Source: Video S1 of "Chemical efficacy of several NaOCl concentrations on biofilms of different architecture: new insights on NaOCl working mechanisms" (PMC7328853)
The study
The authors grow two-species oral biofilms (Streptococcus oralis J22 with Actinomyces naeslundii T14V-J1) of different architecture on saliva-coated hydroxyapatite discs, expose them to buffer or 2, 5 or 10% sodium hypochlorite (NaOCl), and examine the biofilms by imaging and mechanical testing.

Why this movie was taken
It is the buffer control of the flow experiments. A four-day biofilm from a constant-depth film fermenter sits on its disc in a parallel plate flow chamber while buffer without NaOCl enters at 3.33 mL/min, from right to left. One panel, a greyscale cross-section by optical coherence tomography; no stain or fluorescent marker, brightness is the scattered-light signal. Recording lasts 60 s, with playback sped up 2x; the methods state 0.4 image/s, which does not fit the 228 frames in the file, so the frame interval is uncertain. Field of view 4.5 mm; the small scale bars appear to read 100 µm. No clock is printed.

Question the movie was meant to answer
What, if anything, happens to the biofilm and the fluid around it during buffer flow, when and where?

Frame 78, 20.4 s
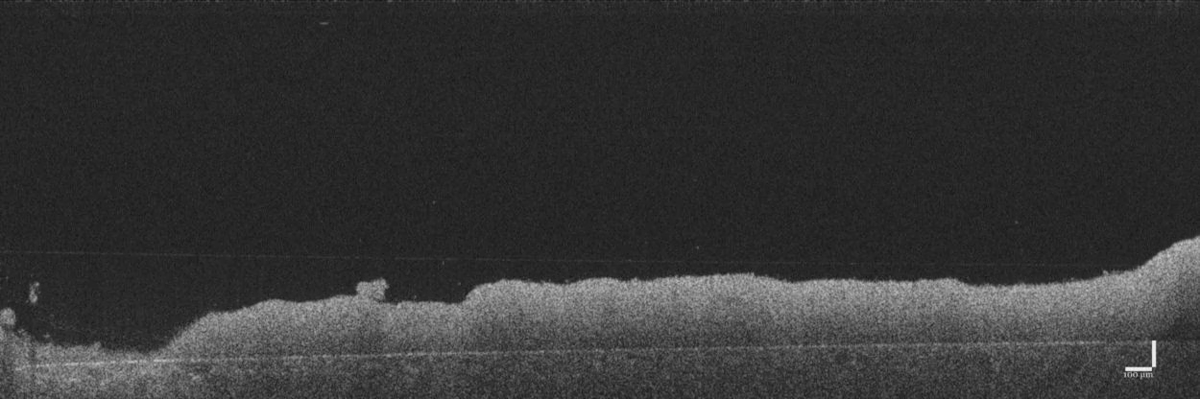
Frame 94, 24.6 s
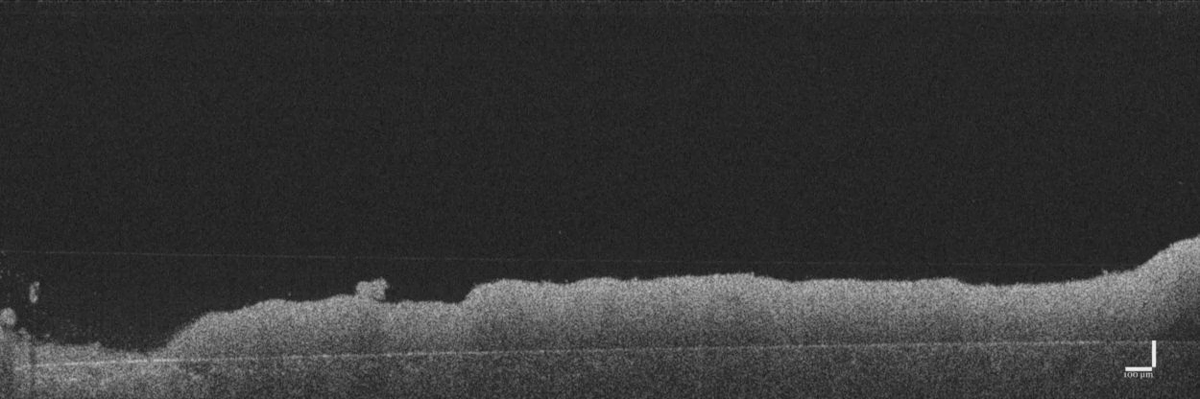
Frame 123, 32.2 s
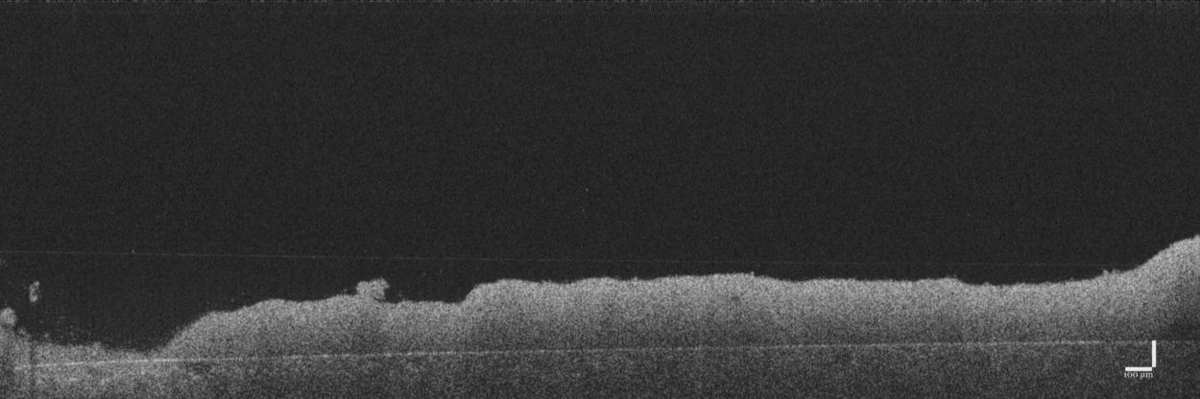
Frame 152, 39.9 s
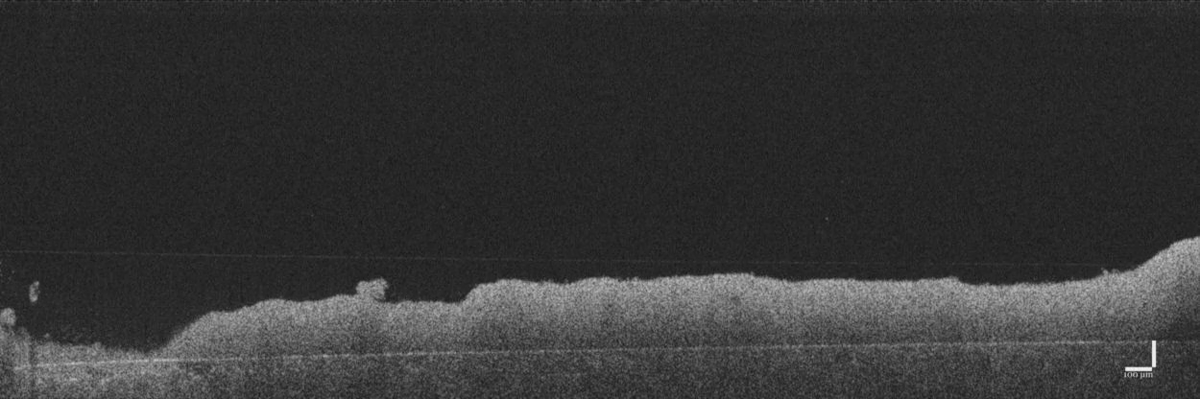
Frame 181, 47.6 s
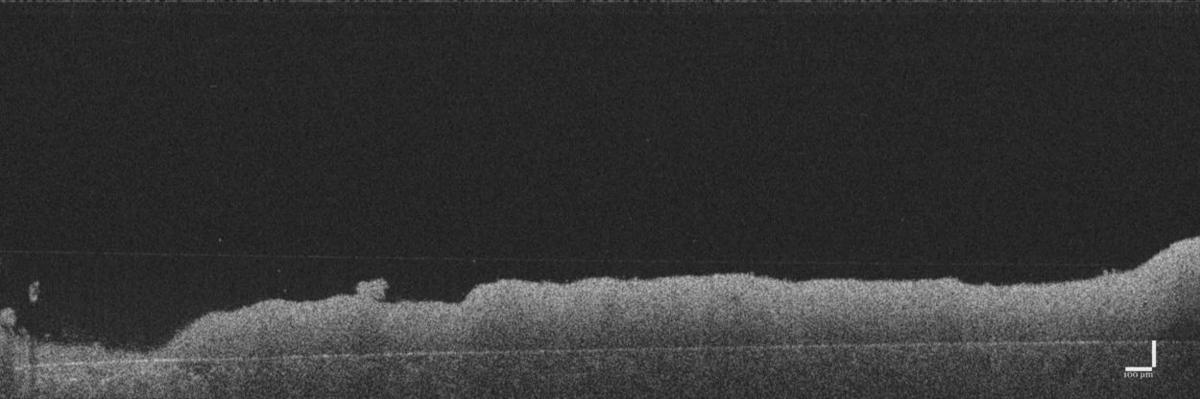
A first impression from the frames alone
Near-floor haze lasts longer than simple washout predicts, hinting at slow local shedding. Specks persist just above the gap floor to the end. The notes measure their drift as about 7 µm per frame at 20 s and about 4 µm per frame at 32 s and 55 s. Over the 150 frames after 20.4 s, even 4 µm per frame adds up to about 600 µm, more than the roughly 500 µm gap, so a uniform store drifting at that pace should have crossed and left. This comparison in frames does not depend on the uncertain clock. Inference: the thin ragged growth slowly releases cells, or material leaks in from a nearly stagnant corner at the slope foot, from still slower fluid nearer the floor, or from outside the section. If it is shedding, the weak spot under buffer is the thin residual growth, not the thick layer.

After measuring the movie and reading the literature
Lingering haze is mainly slow near-wall washout
In the one buffer movie, specks stay over the low floor near the outlet to the end mainly because fluid hugging the floor moves very slowly and is still carrying a cloud that was already upstream in the first frame, so their persistence is not by itself evidence that the thin growth is shedding cells.

The gap near the outlet still holds a faint moving haze when the one buffer movie ends, as the first reader said. Is the thin ragged growth beneath making it? The decisive controls, beads over a bare disc and independent velocities, do not exist, and the mass balance does not close near the outlet. What can be measured points mainly elsewhere.

In frame 1 a cloud of specks already lies over the thick layer and slope, upstream of the gap. It passes high levels first and low levels later in 10 of 10 separate columns. Passage time follows one over height better than a straight descent, as in settling, in 8 of 10; the exceptions are the two columns at x 52-72. A cloud carried by fluid slowest at the wall does this. Measured speeds agree: 5 px/frame at 30 px above the floor, 1 at 8.5, 0.15 at 2.5.

This removes the reader's argument. The 4 µm/frame speed belongs to fluid about 34 µm up. Nearer the floor, fluid needs roughly 270-900 frames to cross 500 µm, and some haze set out from upstream of the gap. The lowest level is still filling at the end, while at the foot the 8-10 px level has cleared.

Steady shedding should look different. A synthetic steady floor release gave neither a late rise nor an orderly arc in the same test; the real lowest layer rises late in 7 of 10 columns. Non-motile cells would stay within 2-4 px of the floor at the nominal clock, about 8 px at the slowest, whereas haze stood at 8-18 px. Shedding that began late, or came from tall tufts, is not excluded.

The sample, thick layer included, shifts by about 0.8 px between frames 45 and 95, mimicking a floor brightening; the arc survives correction.

A small local source therefore remains possible. At x 62-77 haze is 1.6-1.7 times the prediction. The figure depends on baseline and velocity, and the brightest spot is not carried downstream. A nearly stagnant pocket or attached tufts would do the same.

The three NaOCl movies do not test this. The paper reports no removal here, and none of its six figures plots this movie. The nearest paper opened, PMC9325035, uses the same chamber and biofilm without describing such a tail in the passages read. The haze is real but ordinary.

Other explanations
1. Shedding from thin floor growth: main cause about 7%; small extra contribution about 20%. For: excess at x 62-77, brighter haze at x 70-84 (peak 9.4 against 4.5-4.9 elsewhere), flux there above the foot with either baseline. Against STEADY shedding: a synthetic steady floor release put through the same measure gave no late rise (0.21 grey) and no orderly arc, whereas 7 of 10 columns rise and 10 of 10 show the arc; a diffusion model with non-motile cells keeps 95% within 2.3-3.9 px of the floor at 0.264 s/frame (4.8-8.3 px at 2.5 s/frame), yet haze stood at 8-18 px; the bright spot's peak falls to 4.8 just downstream. Not excluded: shedding that began late, release from tall tufts, or clumps lifted by flow.
2. Slow pocket or moving attached tufts at x 52-84 before the outlet clump: about 50% as a local contributor. For: measured speeds of 0-0.25 px/frame up to about 9 px at x 52-72, a bright spot fixed at x 60-80, and 1/height failing at x 52-72.
3. Settling: minor; straight descent is worse in 8 of 10 columns, better in 2.
4. Artefact: the sample shift explains part of the rise in the lowest 4 px, not the haze above. A static tail of about 6-12 grey levels limits the budget.
5. Flow from outside the section: untestable with one plane.

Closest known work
Nearest opened: PMC9325035 (passages): same two species, fermenter, parallel plate chamber and flow rate (0.05 mL/s), real-time OCT; low-intensity material counted as a disrupted layer that easily detaches. Differs: NaOCl/HEDP on dentine, no height-resolved washout in the passages read. PMC3856045 (passages): cell yield from Pseudomonas biofilms in effluent over days at several shear stresses; supports steady erosion in general, not this tail. Not opened, search openings only: PMC12271446, OCT flow velocity beside tissue; PMC7328852, same biofilm with static NaOCl. Searches gave no near-wall washout tail in biofilm OCT. A slow near-wall tail under no-slip flow is established fluid mechanics. What is left as new: only that this control movie shows it.

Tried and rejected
Floor-referenced haze without drift correction gave a false floor jump at frames 80-95; redone corrected. A registration script failed and was rewritten. Mass balance with two baselines and a streamline model closes neither for nor against a small source at x 62-84. The late-filling test failed in 3 of 10 columns and 1/height in 2 of 10; in four columns (112-122, 122-132, 142-152 and 52-62) a straight or logarithmic curve also did better than 1/height. Speeds at x 52-72 are biased to zero by fixed pattern; the one negative value was interpolated over. The synthetic control covers steady release only. Tracks starting at the floor could not be tested: specks there are speckle-sized and fade within a few frames. The frame interval enters only the diffusion estimate.

